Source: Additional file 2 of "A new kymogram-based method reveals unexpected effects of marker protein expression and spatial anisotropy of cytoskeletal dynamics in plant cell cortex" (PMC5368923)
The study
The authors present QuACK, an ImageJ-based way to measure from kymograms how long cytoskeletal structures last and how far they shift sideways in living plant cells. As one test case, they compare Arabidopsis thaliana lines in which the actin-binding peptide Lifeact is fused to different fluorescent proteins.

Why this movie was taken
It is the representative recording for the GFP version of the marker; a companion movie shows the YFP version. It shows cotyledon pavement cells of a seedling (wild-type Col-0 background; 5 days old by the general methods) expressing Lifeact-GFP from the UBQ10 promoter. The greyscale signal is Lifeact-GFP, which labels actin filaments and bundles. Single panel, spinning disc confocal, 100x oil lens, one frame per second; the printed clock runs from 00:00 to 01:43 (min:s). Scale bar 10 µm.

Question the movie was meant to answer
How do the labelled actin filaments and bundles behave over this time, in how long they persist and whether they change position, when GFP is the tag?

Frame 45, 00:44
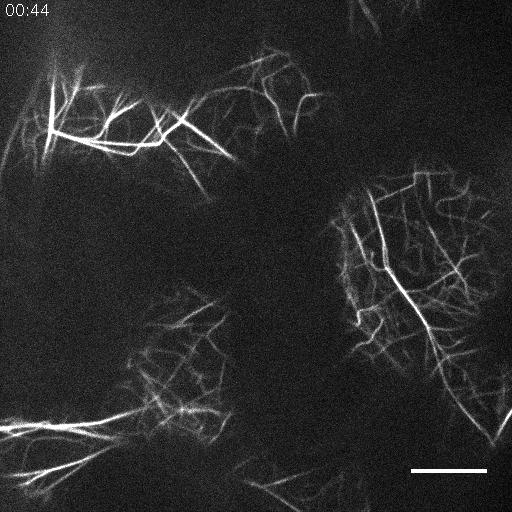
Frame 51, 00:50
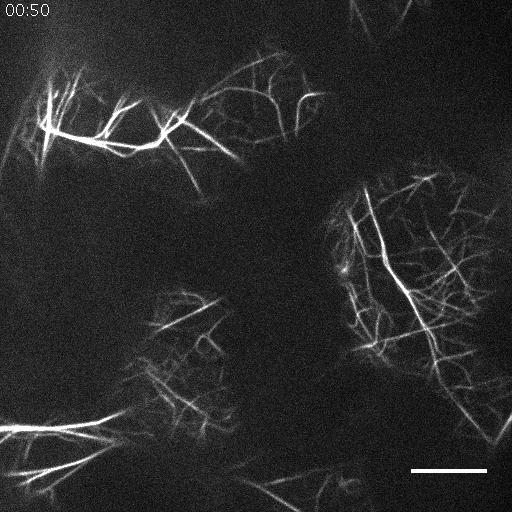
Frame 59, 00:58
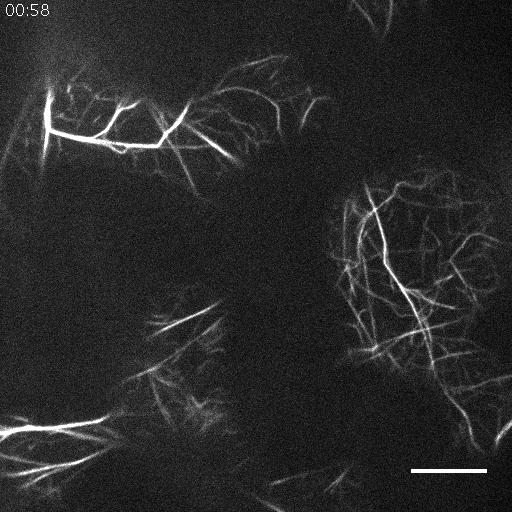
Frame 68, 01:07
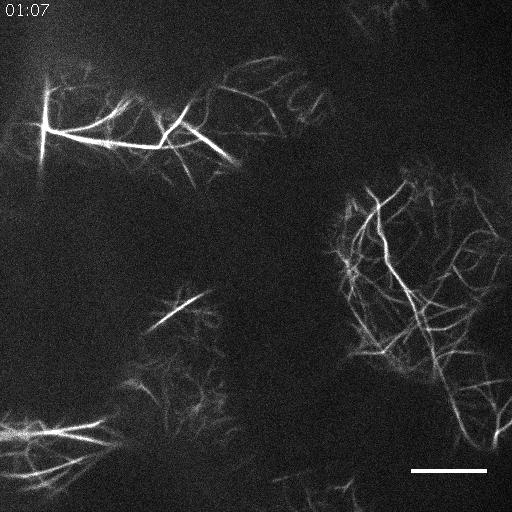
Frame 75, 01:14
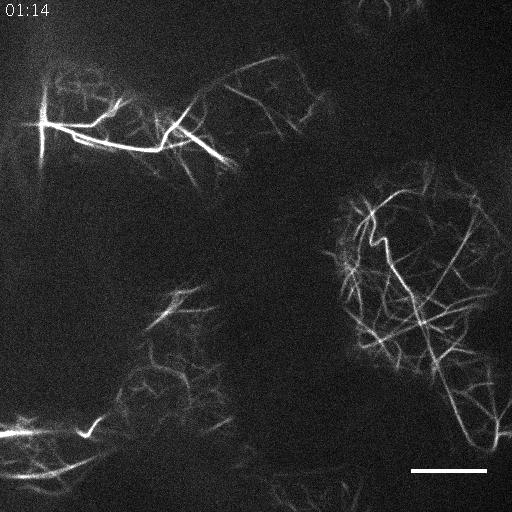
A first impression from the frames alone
The framework swaps neighbours like a soap-film network. Seen: at first the main bundle continues through the crossing into the arm toward the upper lobe, with the oblique bundle joined at that crossing. From about 00:41 a sharp corner forms on the main bundle, the old connection of the oblique bundle weakens, a short link joins it to the corner (by 01:31), and by 01:36-01:43 the main bundle runs almost straight into the oblique bundle, leaving the upper arm as a side branch. The notes give the steps separately. Inference: together they resemble a T1-type exchange, expected if adhesion between bundles and tension along them set junction positions. It would reroute organelle tracks without breaking the main bundles. Alternative: overlapping bundles slide past one another with no mechanical junction.

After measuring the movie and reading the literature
Plant actin cables rewire along a thin strand
In one living leaf cell, a thick actin cable changed which neighbour it runs into: a thin strand came to bridge the two, part of the old path was lost, and the small triangle left between them closed within seconds as the main cable jumped sideways.

One event in one cell shows the full sequence; no other movie repeats it. Its cause cannot be tested here, because there is no cut, no z-stack and no mutant.

At the start, the main bundle of the upper-left cell runs through a crossing into an arm toward the upper lobe, and an oblique bundle ends at that crossing. From frame 41 a new corner forms on the main bundle. A thin filament, visible by frames 50-56, crosses the oblique bundle and later rises and straightens into a bridge. At frames 79-81 the upper arm abruptly loses about 45% of its signal and straightens; the oblique bundle's old upper stub dims afterwards, incompletely. By frame 92 corner, bridge and arm outline a small triangle. The arm's foot then slides along the bridge (by eye), and the main bundle jumps 1.0 um in four seconds. At that point of the bundle no window starting in frames 1-87 moved more than a third as far, while another thick bundle stayed still. Drift does not explain this.

The first reader's outline is right, with corrections: the final path still bends by about 40 degrees, the bridge predates 01:31, and the weakening of the old connection is partly confounded by the arm moving away.

The interpretation is only partly supported. I expected fading of the old stub to release the arm. It did not: the arm straightened first, and frame-to-frame changes were uncorrelated. The local jump as the triangle closes still favours a linked junction, but streaming, an unlabelled organelle or sliding overlap remain possible. In the YFP movie the one thick crossing followed stayed crossed for 76 s while a bundle straightened through it. A T1 exchange is not supported: the three arms keep the same order and no compartments change neighbours. Zippering along a bridge with collapse of a triangle fits better.

A looser case in the right-hand cell, frames 1-21, shows a bundle rerouting along a thin filament, without triangle closure.

The source paper uses the movie only to compare mobility between tags; Fig. 7 shows the field before the event, and Figs 5 and 8 do not address it. Catch-and-zipper bundling, severing and sliding are established in plant actin, and collapse of triangular loops by zippering is published for axon networks. What remains is one clear instance of a particular sequence. Cutting the bridge before closure, or counting such events in villin and myosin XI mutants, would test the mechanism.

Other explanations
(a) Bundles overlap or slide at different depths with no mechanical junction: about 20%. For: single plane; stub and A dim as if leaving focus; A's straightening does not follow the stub's fall; the YFP crossing behaves as a passive overlap. Against: M jumps locally while A's foot slides.
(b) Streaming, myosin or an unlabelled organelle moves the bundles: about 20%. For: fast, local displacement. Against: O keeps its slope (34-37 deg at frames 80-104) and the left bundle stays still. Not excluded.
(c) True T1 exchange from tension and adhesion: about 4%. Against: arm order unchanged; no edge shrinks and regrows at right angles. Faint arm B (the link's upper half) leaves a small doubt.
(d) Drift, splice, bleaching or display artefact: about 1%.

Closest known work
Nearest, PMC3426786 (opened, passages): plant actin bundles form by 'catch and zipper' (citing Khurana 2010), elongate, buckle, bundle and are severed, and reorganise by bundling, unbundling and myosin-dependent sliding (citing Smertenko 2010). Same: every elementary step needed here. Differs: no partner exchange along a bridge with triangle closure in the passages read; primary papers not opened.
PMC5478281 (opened, passages): axon networks. Same: zippering vertices, collapse of triangular loops to one vertex, comparison with foam coarsening. Differs: axons, minutes to hours, forces measured.
PMC13280191 (opened, passages): Arabidopsis cortical actin model; restates catch-and-zipper, does not simulate cross-linkers.
PMC3709099 (opening of abstract only): pavement-cell actin as an unstable interconnected track that rearranges.
PMC5368923 (source, opened): not reported.
Left as new: only the particular sequence in one event.

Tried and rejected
My first reading, that fading of the old stub released A's kink, was tested and rejected: A straightens first and the changes do not correlate. Global drift and splicing rejected. The least-cost path already takes the link at frame 75 and hops to a neighbouring filament at frames 84-88 and 95-100, so those branch readings were not used. Stub brightness after frame 97 was not used, as the line then samples merged bundles. Displacement nulls at x=120 and 135 fail by hopping between strands. A 120-degree force balance was not fitted: tensions unknown, bright pixels saturated. The rearrangement in the right cell at frames 82-104 was looked at and not counted; it shows no clear bridge.

